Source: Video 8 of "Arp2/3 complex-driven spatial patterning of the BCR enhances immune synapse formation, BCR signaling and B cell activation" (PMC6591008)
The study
The authors image mouse B cells contacting antigen on antigen-presenting cells, or antibodies fixed to glass, and deplete or inhibit the Arp2/3 complex, which nucleates branched actin, to test its role in actin organization, receptor clustering and signalling.

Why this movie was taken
It is the control for a matching movie of cells given the Arp2/3 inhibitor CK-666. A20 mouse B-lymphoma cells expressing F-Tractin-GFP, which binds F-actin (shown in white), were pre-treated for 1 hr with 100 µM CK-689, an inactive analog of CK-666, then added to glass coated with anti-IgG, which binds the B cell receptor and stands in for antigen. Imaging of the cell-glass contact site by TIRF-SIM began about 5 min later. Single panel, one cell; one image per second for 1 min; printed clock 00:00 to 01:00 (min:s), counted from the start of imaging. Played at 10 frames per second (10X real speed). No scale bar in the frames.

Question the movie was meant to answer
How is F-actin arranged at the contact site of a control-treated B cell, and how, if at all, does it change over one minute, at the cell edge and further in?

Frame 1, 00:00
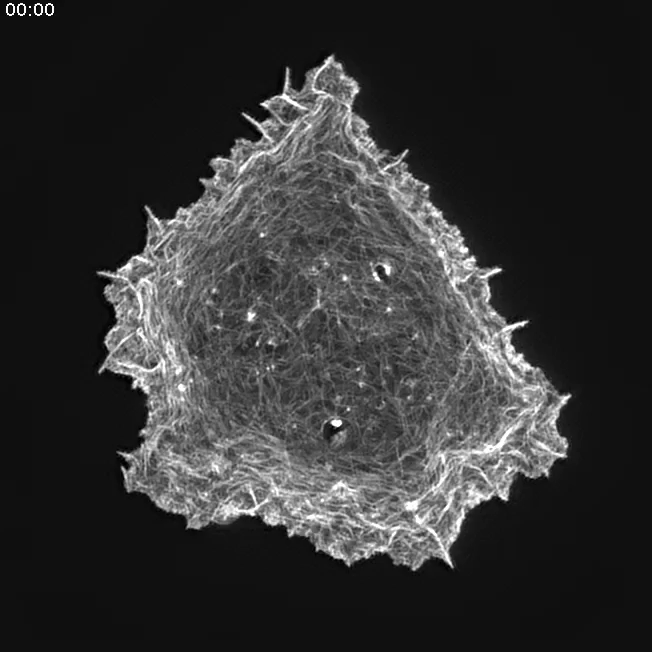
This A20 B cell has spread on anti-IgG as it would on an antigen-bearing cell, and its actin cortex has already sorted into zones. In B cells generally, receptor engagement activates Rac and WASp-family proteins, which switch on Arp2/3; Arp2/3 nucleates branches from existing filaments, and their growth pushes the membrane outward. Formins build straighter filaments, and myosin II can pull these into arcs parallel to the edge. Inward actin flow then helps gather receptor microclusters toward the centre. CK-689 should leave Arp2/3 active, so this cell sets the baseline for CK-666.

About five minutes after plating, F-Tractin reports a dense, fine-textured peripheral meshwork with a scalloped margin, the architecture expected of branched lamellipodial actin. Straight bundles cross this rim and some project as short spikes, probably filopodia-like. Just inside, filaments run along the cell edge as arcs, most clearly on the straighter sides, suggesting contractile tension between the corners. The centre is not cleared: a thinner web of filaments remains, dotted with bright actin foci, which could be Arp2/3-dependent patches or endocytic sites. Two dark round gaps with bright actin beside them may be vesicles or places where membrane lifts off the glass. One frame cannot show whether the rim is growing or flowing inward.

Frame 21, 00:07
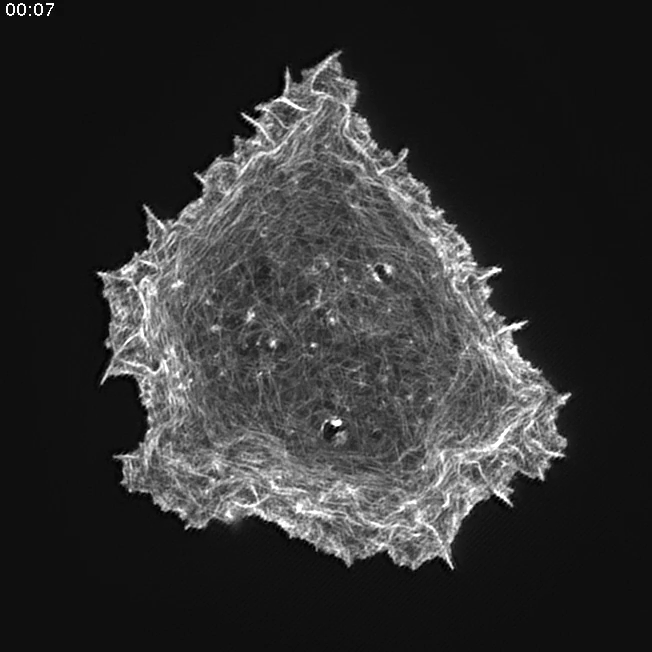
Over these seven seconds the rim works as an actin treadmill. The footprint barely changes, growing by less than 1%, yet F-Tractin-labelled bundles and meshwork slide inward around most of the cell and slow sharply where the arcs begin. With the edge nearly still, actin must be added at the margin about as fast as the network moves back, so most new assembly feeds retrograde flow rather than spreading. In other A20 cells on anti-IgG, depleting WAVE2, which activates Arp2/3, slows this flow (PMC10705906).

The margin also adjusts patch by patch. On the left-hand lobe the thin meshwork between spikes draws back and one spike tilts, two short spikes at the lower-left corner merge into one that lengthens, and the spike at the upper tip grows longer.

The outer arcs creep inward at roughly a quarter of the rim's speed, and the centre shows no net flow. The centre instead remodels in place: a branched bundle dissolves, some foci fade as others appear, and one focus opens into a small ring. Such turnover fits Arp2/3-driven patches, perhaps on endocytic or vesicle membrane, but F-Tractin alone cannot identify them. The two dark gaps stay fixed, so they are not short-lived fluctuations in the network.

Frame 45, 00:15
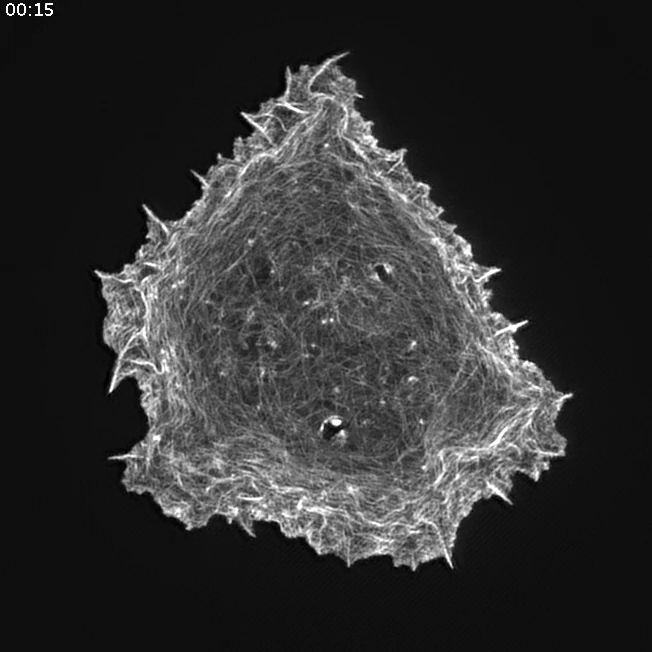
The rim now shows local bursts of outgrowth on top of the continuing inward flow, so assembly narrowly exceeds loss for the whole cell while the balance shifts from patch to patch. In the left-hand lobe, the meshwork that had drawn back between the spikes bulges out again, while the spike below it keeps swinging as a stiff bundle hinged at its base. At the notch in the lower margin, F-Tractin haze beyond the edge gives way to a sharp spike with meshwork at its base. Because TIRF reports only actin near the glass, a protrusion probably came down from above and made contact, rather than simply growing along the surface.

The arcs stay recognisable, with only slow inward creep at their outer side, while bundles in the lower rim bend and are carried toward them, some fading on the way. In the centre, the older foci on the left dim while a pair near the middle and others toward the right brighten. This supports continual local assembly and disassembly. The two large gaps persist, though actin beside the upper one weakens.

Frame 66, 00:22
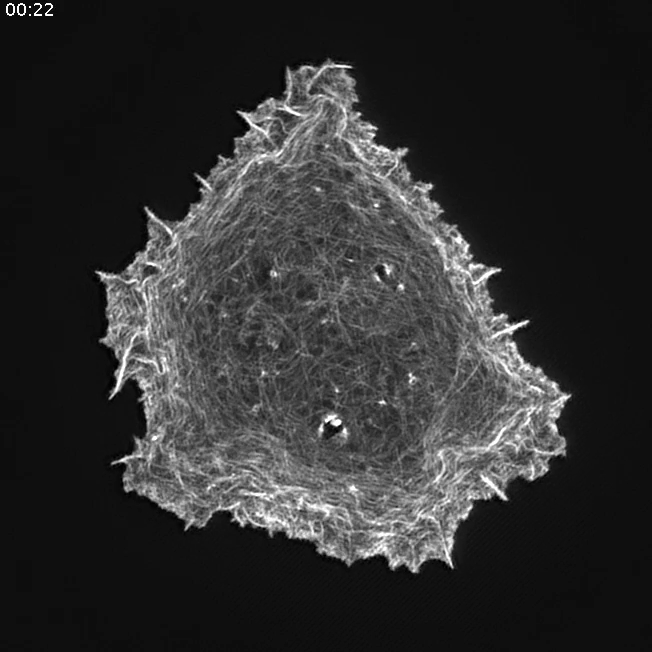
The rim turns a protruding spike into a bundle lying along its own edge, showing that spikes can feed actin back into the flowing network. At the lower notch, the spike that had just appeared swings sideways over about four seconds until it lies along the margin as a curved bundle. Bright, finely serrated F-actin fills the space behind it and then begins to grow beyond it, probably a fresh burst of Arp2/3-driven branching, although membrane settling closer to the glass would also brighten it in TIRF. The bundle stays visible inside this new meshwork, so the spike was neither disassembled nor lost. At the upper tip, the long spike likewise swings down onto the margin as meshwork fills in beside it. Growing meshwork or membrane tension could push the spikes over; the movie does not report which.

Inward flow continues through the rim and again slows at the arcs, which keep their arrangement. In the centre, the middle pair of foci fades, while new foci appear near the upper gap and higher in the web, and one on the right becomes a small branched cluster. Both gaps stay in place, so turnover continues around stable features.

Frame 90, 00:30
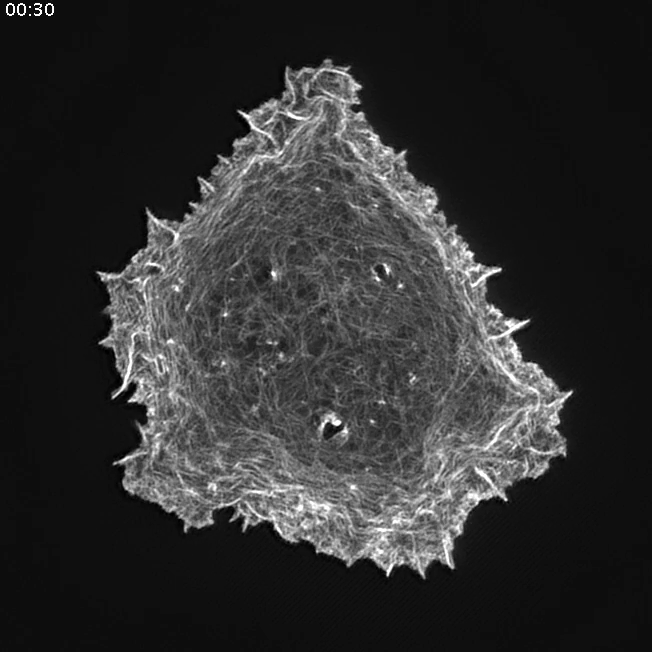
The rim keeps converting local actin assembly into small advances, while most of the network still flows inward and the footprint grows by only about half a percent. Along the lower margin, the serrated meshwork that filled in earlier pushes outward beside the notch. A short new spike there is overtaken by it and becomes the border of the advancing bulge. The curved bundle at the notch's inner border is the former notch spike, now with meshwork and short spikes growing beyond it. In the concavity below the left-hand lobe, small projections grow where the edge had been smooth; one has a blurred tip, so it probably rises off the glass. Arp2/3-driven branching probably supplies the sheet while some filaments are gathered into bundles, although the movie labels neither process.

At the upper tip, the long spike lies flat along the edge and meshwork starts to extend beyond it. Spikes are therefore being absorbed into the rim as bundles parallel to the edge rather than lost.

The arcs keep their arrangement. In the centre, activity shifts back to the left: several foci brighten there, one faint cluster becomes a short bar, and a small ring forms in the lower rim. The gaps persist, with their bordering actin reshaping slightly.

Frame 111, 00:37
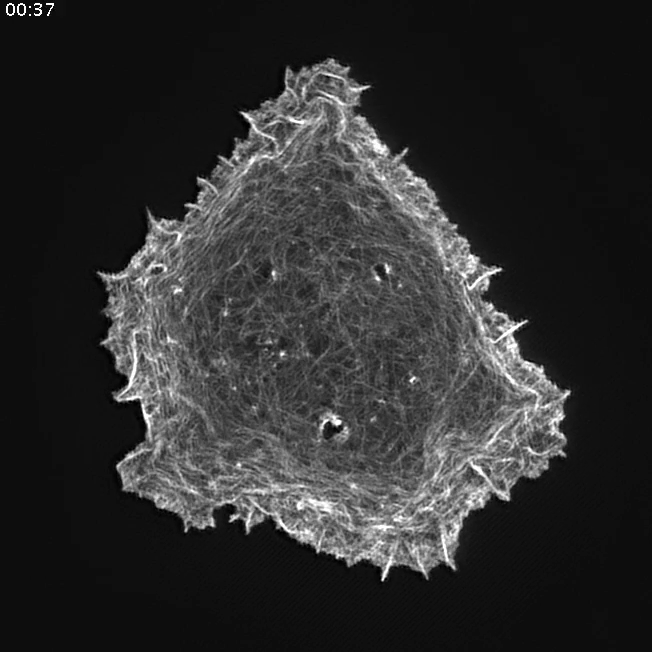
The rim abruptly reshapes the concavity below the left-hand lobe, trading small projections for a smooth, bundle-edged margin. Two projections persist until 00:35: a spike rising from the lower side, whose blurred tip suggests it stood off the glass, and a short one beneath the hinged spike. One second later F-Tractin marks a bright straight line along the indented edge, and meshwork fills beside the hinged spike and the lower corner, making both corners blunter. The raised spike most likely dropped onto the glass and lay down along the edge, as the notch spike did earlier, because actin growth alone would hardly build so long a bundle in a second. Tension between the two corners could help keep the line straight, but nothing here reports tension.

At the upper tip, the bundle that had been a spike moves inward while new meshwork and a new spike grow outside it, making the rim's retrograde flow easy to see. Spikes along the lower margin sharpen and their shafts lengthen toward the arcs, which keep their arrangement.

In the centre, several left-hand foci and the small ring in the lower rim fade, while the right-hand branched cluster condenses into a compact spot. In the left-hand lobe, a curved bundle becomes more ring-like around a dark gap, possibly a small membrane fold. The two large gaps persist.

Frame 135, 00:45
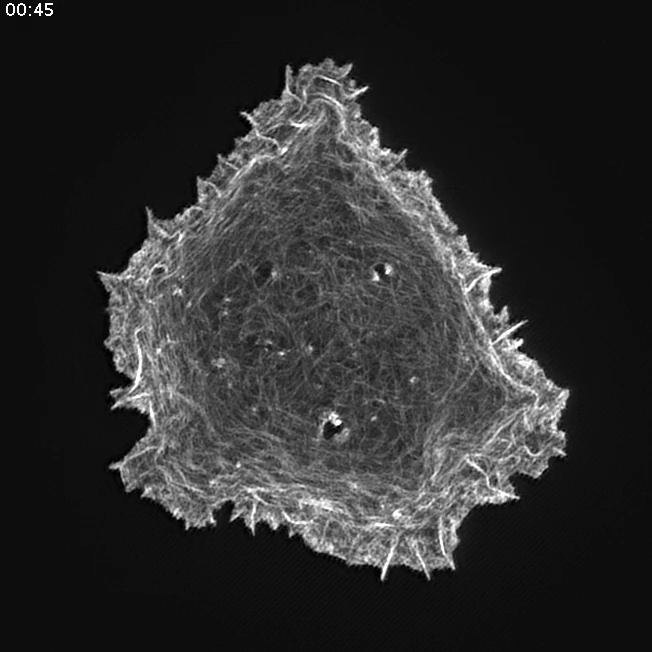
The rim grows new meshwork outside the bundle-edged margin below the left-hand lobe, so the smooth edge is short-lived even though its bundle survives. From about 00:41 the lower corner sharpens from a blunt edge into a spike, and the corner above splits into short projections. Meshwork spreads outward from that upper corner, and by 00:45 the upper end of the straight bundle lies inside the rim rather than at its edge. Local polymerisation probably pushes membrane out here while the bundle is left behind and drawn inward, although membrane lowering into TIRF range could contribute.

Near the right-hand lobe, a straight bundle kinks as its tip shifts outward along the margin and meshwork advances beside it. Loading from that meshwork, or inward flow against a held tip, could buckle it. Small projections also grow beside the right-hand spikes, while parts of the lower margin become smoother between persistent bundles. The flattened bundles at the upper tip and in the left-hand lobe keep moving inward behind a nearly stationary edge.

The arcs keep their arrangement, with only slow creep at their outer side. In the centre, the compact right-hand spot dims and small foci strengthen toward the left and middle, while a focus in the lower rim brightens. The left-lobe ring opens into a hook, and both large gaps persist.

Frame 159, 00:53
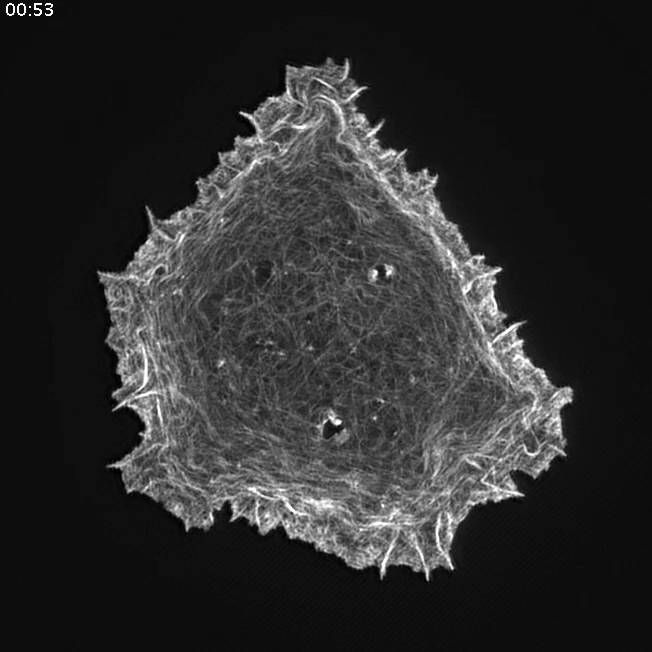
The rim fills gaps between existing bundles with meshwork, in keeping with Arp2/3-driven branching advancing membrane between stiffer supports. On the right margin, F-Tractin-labelled meshwork spreads between two persistent spikes, joining formerly separate projections into a broader fringe. The right-hand corner also becomes blunter and extends slightly, while a new spike forms below the upper tip. In the concavity below the left-hand lobe, the short projections at the upper corner resolve into one longer spike. The straight bundle behind it is the one that had lined the indented edge: it now lies wholly inside the rim, with fresh meshwork occupying its former place at the margin.

That inward transfer matches the rest of the rim. The curved bundle in the left-hand rim, formerly the hinged spike, and the flattened bundle at the upper tip both continue inward while the edge outside them hardly moves. Rim-wide retrograde flow thus carries bundles toward the arcs, where movement slows to a fraction of the rim's speed.

In the centre, the lower-rim focus persists for several seconds and then fades. Small foci strengthen to the right of the lower gap, where a tiny dark opening appears, and actin around the upper gap brightens. Both large gaps remain.

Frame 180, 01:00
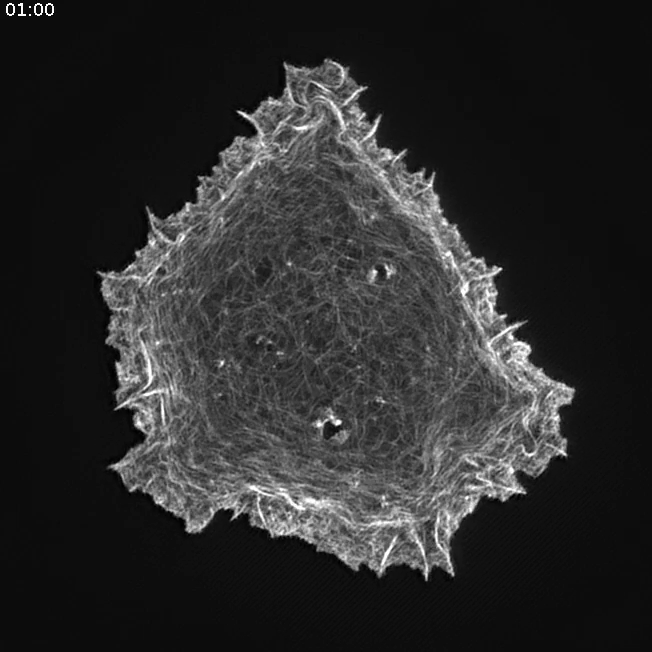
The rim ends the minute still renewing itself patch by patch while its network flows inward. Along the lower margin, meshwork fills the spaces between the short spikes beside the notch, leaving a smoother edge with fewer separate points. A small rounded bulge of meshwork grows beneath the hinged spike in the left-hand concavity. At the upper tip, a spike curls over within about a second into a rounded, bundle-edged lobe, probably bent by growing meshwork or membrane tension. On the right margin, F-Tractin brightens in a folded patch below a persistent spike, perhaps a small ruffle.

The curved bundle in the left-hand rim and the flattened bundle at the upper tip edge further inward, carried by the rim's flow, while the arcs move little. In the centre, the middle focus fades and the tiny opening closes, but both large gaps persist.

Over the minute, this control cell enlarged its footprint by only about 3% while its rim streamed inward throughout, fastest along the lower margin, and slowed at the arcs. The central web showed no net flow and remodelled in place, with foci lasting from seconds to tens of seconds. Only comparison with CK-666 can test which activities need Arp2/3.

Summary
Anti-IgG on the glass engages the B cell receptor, which in B cells generally activates Arp2/3. Branched actin then pushes the membrane outward, while formins and myosin II build and tension straighter filaments. This CK-689-treated A20 cell had already spread at 00:00, with a dense, spiked rim, arcs parallel to the edge and a thinner central web.

Throughout the minute the rim flowed inward on every side while the footprint grew by only about 3%. Most new actin at the margin therefore fed retrograde flow rather than spreading. The flow slowed sharply at the arcs and vanished in the centre. Spikes were recycled into it: the lower notch spike of 00:15 folded along the margin by 00:19, the upper-tip spike lay flat by about 00:24, and a spike in the left concavity probably laid down at 00:36. Each became a bundle that new meshwork outgrew. Meshwork joined spikes on the right margin by 00:53. Central foci came and went over seconds to tens of seconds, while two dark gaps persisted.

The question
F-actin forms three zones: a peripheral meshwork crossed by bundles and spikes, arcs parallel to the edge, and a sparser central web with foci. All are visible at 00:00 and remain at 01:00. The rim combines local outgrowth and retraction with continuous retrograde flow, at a typical speed that would cross the rim in one to two minutes, and in under a minute along the lower margin. The outer arcs creep inward at roughly a quarter of that speed; further in, filaments and foci remodel without net flow.

The movie answers clearly for arrangement and dynamics in this cell. It does not label Arp2/3. In the matching CK-666 movie, the contact F-actin is broken into patches and shows no measurable inward flow, consistent with a need for Arp2/3, but that is one cell each.

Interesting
1. Spikes bend over, lie along the edge and move inward as bundles (notch 00:15-00:19, upper tip 00:15-01:00; seen clearly). They may be one source of the arcs: in B cells on anti-Ig plus ICAM-1, mDia1-made filaments in edge spikes run into the arcs (PMC9142150). None was followed into a mature arc here. Other spikes, two on the right margin and one at the left corner, keep their tips in place all minute, through anchoring or tip growth matching the flow (a guess). Longer imaging with mDia1, fascin and integrin markers would test both.

2. The border between rim and arcs sharpens into bright bundles along the right margin from about 00:30 and the lower margin by 01:00. Flow slows just there, so arriving filaments should pile up; myosin II may compact them (confident of the slowing, unsure of the cause). Myosin imaging, with blebbistatin or formin inhibition, would test this.

3. The lower gap keeps its place while the actin on its upper side spreads from one bright spot at 00:00 into a patchy cluster by about 00:20-01:00. Actin may be assembling on a vesicle or membrane invagination (change: fairly sure; identity: a guess). Membrane dye, Arp2/3 and endocytic markers, with 3D imaging, would test this.

